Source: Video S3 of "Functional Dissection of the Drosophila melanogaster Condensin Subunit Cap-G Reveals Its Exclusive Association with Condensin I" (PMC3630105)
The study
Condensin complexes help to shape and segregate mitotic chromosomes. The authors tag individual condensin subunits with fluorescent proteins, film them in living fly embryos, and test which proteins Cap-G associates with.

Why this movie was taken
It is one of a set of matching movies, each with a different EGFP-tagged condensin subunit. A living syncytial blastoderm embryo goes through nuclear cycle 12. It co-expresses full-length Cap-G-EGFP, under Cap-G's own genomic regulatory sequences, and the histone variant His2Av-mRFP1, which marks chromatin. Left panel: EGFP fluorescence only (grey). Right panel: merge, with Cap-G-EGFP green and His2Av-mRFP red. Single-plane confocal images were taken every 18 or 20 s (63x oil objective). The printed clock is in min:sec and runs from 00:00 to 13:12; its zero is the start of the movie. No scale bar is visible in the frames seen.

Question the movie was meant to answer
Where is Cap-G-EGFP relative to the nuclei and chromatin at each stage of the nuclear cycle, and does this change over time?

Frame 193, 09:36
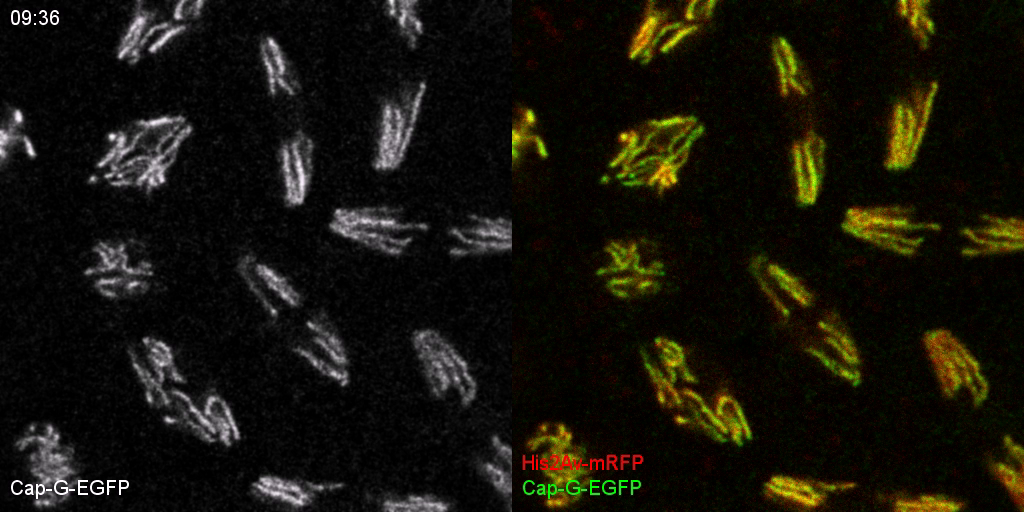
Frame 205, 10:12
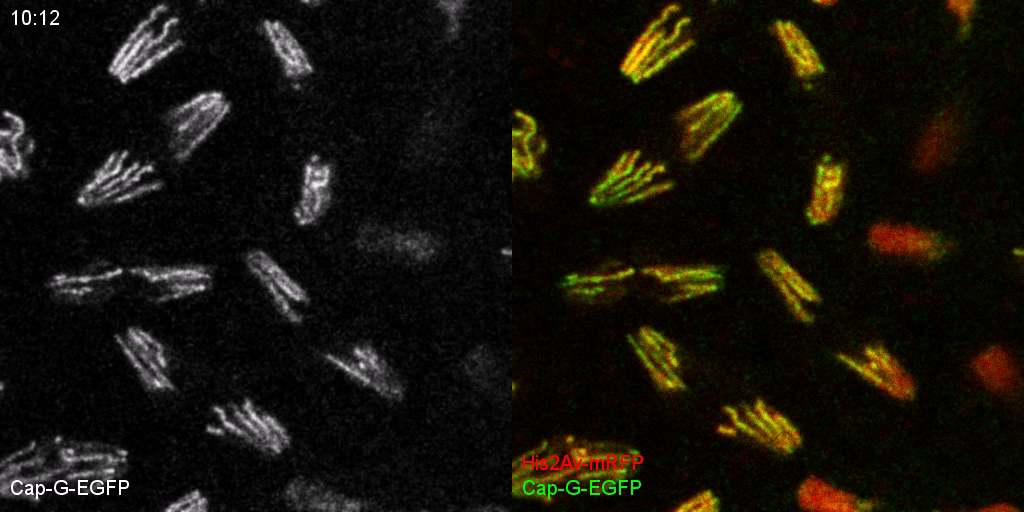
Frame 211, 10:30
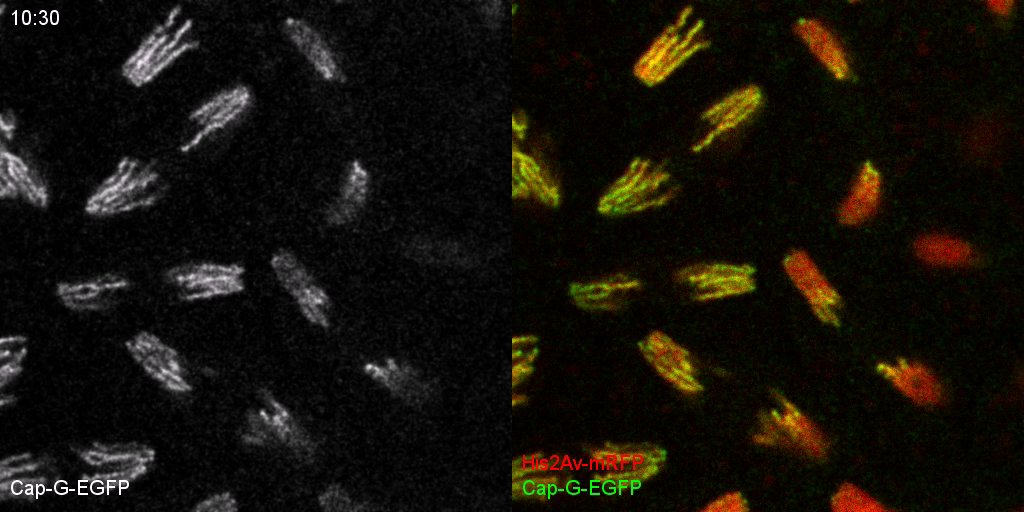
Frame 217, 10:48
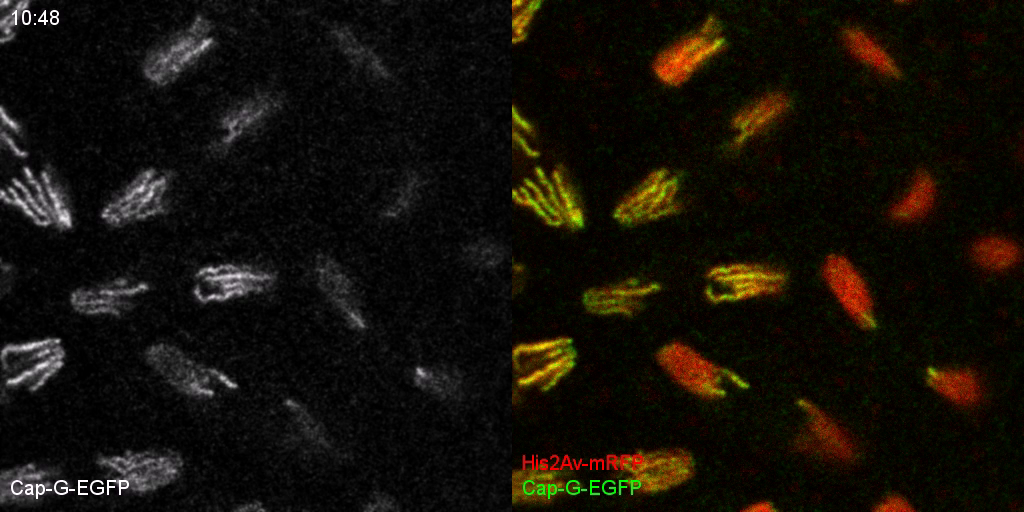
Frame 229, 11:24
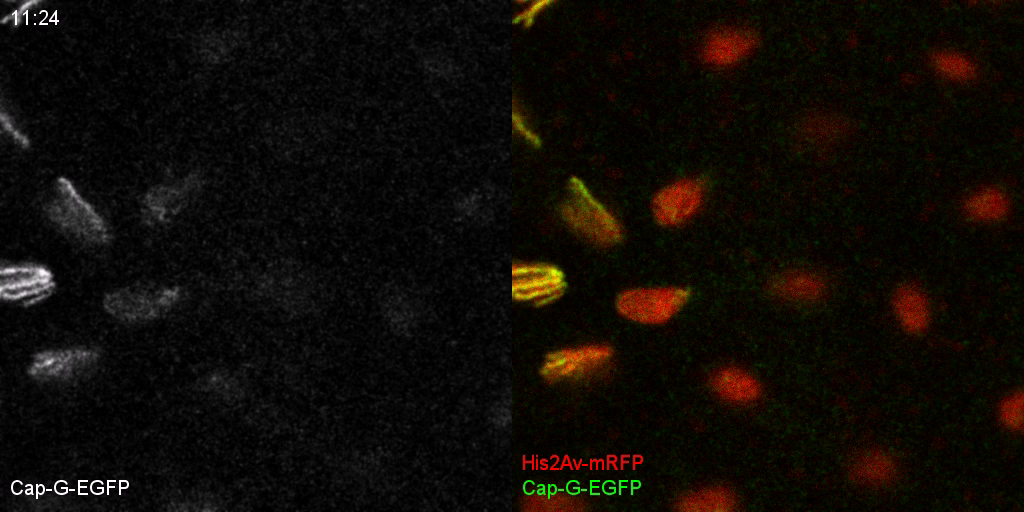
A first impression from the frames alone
Cap-G leaves each daughter set as a front running from the pole-facing end to the trailing arm tips. Seen: at 09:54 the right-hand daughter is smooth and His2Av-rich at its pole-facing end, while its trailing arms are still fully lined with Cap-G. By 10:30-10:48 both central sisters keep Cap-G only at their facing inner ends, so the pattern is mirrored across the midzone. Later nuclei repeat it. A focal tilt or fixed channel offset would not mirror between sisters. Established: midzone Aurora B gradients can phosphorylate chromatin by position, and falling Cdk1 plus phosphatases drives mitotic exit. Inference: a position-dependent signal sets when condensin I unloads. The alternative is a chromosome-intrinsic order from centromere to telomere, which looks identical because centromeres lead.

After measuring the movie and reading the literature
Condensin leaves separating chromosomes from the pole-facing end
In the fly embryos filmed here, three tagged parts of the chromosome-shaping condensin complex disappear first from the end of each separating chromosome set nearest the spindle pole and last from the trailing arm tips; the cause was not tested.

At the end of mitosis condensin I must come off the chromosomes before they open into nuclei. What makes it leave in the order seen here is untested: the movies carry no kinase, centromere or envelope marker and no perturbation.

The source paper plots one falling brightness per nucleus. The movie shows that the fall is ordered along each chromatid set. Before loss, Cap-G relative to histone is slightly richer at the pole-facing end, where centromeres lead (median log2 tip/pole ratio -0.38, 25 set-frames). During loss the bias reverses to +1.04; 20 of 21 set-frames are tip-rich, from 13 daughter sets, all 13 of them positive at some mid-loss time. Four of the 21 are weak or contrary (-0.03 to +0.49), and two dim sets are pole-rich after loss. Green alone is brighter at the tip than at the pole end in 20 of 21, so a red rise is not the cause. Images show a smooth red pole-facing body with bright strands left on the midzone side.

It is not an imaging fault: five of five sister pairs are mirrored, 4-pixel channel shifts change little, and saturation is negligible.

It repeats with other subunits, one embryo each. EGFP-Cap-D2 goes from -0.02 to +1.13 (11 of 11 at frame 163, though 3 of 11 were negative at 157, one of them well into loss). SMC2-EGFP goes from -0.01 to +0.91 (9 of 9). One cell with a shortened Cap-G looks the same by eye. Cap-H and SMC4 were not filmed.

Timing adds a clue. Exit runs right to left across the embryo, and right-hand sisters are ahead early in loss, although one (D) later keeps more signal than its partner. Seven of seven sets whose midzone end faces this sweep still clear from the pole end. The sweep therefore does not set the order within a set.

A midzone Aurora B/Cdk1 gradient predicts this, and an opened Drosophila study names condensin I among its substrates. Centromere-to-telomere order, or nuclear reassembly starting where chromatin is most bundled, predicts the same picture. With one plane and one to three samples per set, a moving front is inferred.

The paper reports the loss, but not its order in the text and figures examined; Figs S2 and S5 were not opened. The founding gradient paper could not be read. What is left as new is the measured order for condensin subunits in these embryos: a new case of graded mitotic exit. Deciding test: fast volumetric imaging with a centromere marker on chromatids with misplaced centromeres, with and without anaphase Aurora B inhibition.

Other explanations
1. Chromosome-intrinsic order, centromere or pericentromere first (about 28%). For: centromeres lead, so it predicts the same picture; Cap-G loads at centromeres first (Fig. 3B, S7). Against: nothing decisive here.
2. Nuclear reassembly geometry (about 17%): bundled pole-end chromatin coalesces first and protruding tips are enclosed last. For: loss coincides with the smooth red body, and the last tips protrude from it. Against: no evidence either way, since no envelope marker; may overlap the best explanation.
3. Optical mixing by out-of-focus red at the thick end (under 5% as sole cause). For: tip bins are often dimmer in red. Against: green alone gives the order in 20 of 21 mid-loss set-frames.
4. Channel lag or offset (under 2%). Against: mirrored in five of five pairs; survives 4-px shifts.
5. Embryo-wide exit sweep passing through each set (under 2%). Against: seven of seven sets facing the sweep clear against it.

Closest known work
Nearest opened: PMC6706241 (by keyword; Afonso 2019, Drosophila S2 and human cells) proposes a midzone Aurora B/Cdk1 gradient letting PP1/PP2A dephosphorylate substrates "e.g. Lamin B and Condensin I" as chromosomes leave the midzone. Same: condensin I and graded exit. Left as new: the measured pole-to-tip order of loss within single chromatid sets, in syncytial embryos, for three tagged subunits. PMC3630105 (source, opened by keyword): time of loss, not order. PMC11821524 (by keyword; zebrafish): phospho-H3 and envelope reformation scale with midzone distance; no condensin passage. PMC5703609 (by keyword; fission yeast): condensin release needs the Ran-GTP gradient; supports rival 2; no arm order found. PMC10040841 (review, by keyword) and PMC5451211 (by keyword): no unloading order found. PMC3480639 (abstract only): Repo-Man/PP1 at exit. PMC5240038 (Afonso 2014) could not be opened and may already show condensin I spatially. From memory only: Su et al. 1998 (Genes Dev), which I recall reports phospho-H3 loss beginning at the pole/centromere side in fly embryos; not found by search.

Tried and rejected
Rejected: channel misregistration (4-px shifts), saturation, red rise alone (green gives the order in 20 of 21 mid-loss set-frames), the embryo-wide sweep as cause of the order (seven of seven sets against it), a Cap-G-only effect (Cap-D2, SMC2). Not established: a moving front with a speed, retention against absolute midzone distance (too few samples), the whole complex (Cap-H and SMC4 not filmed here; SMC2 is shared with condensin II), and import-signal independence (one NM cell, by eye).

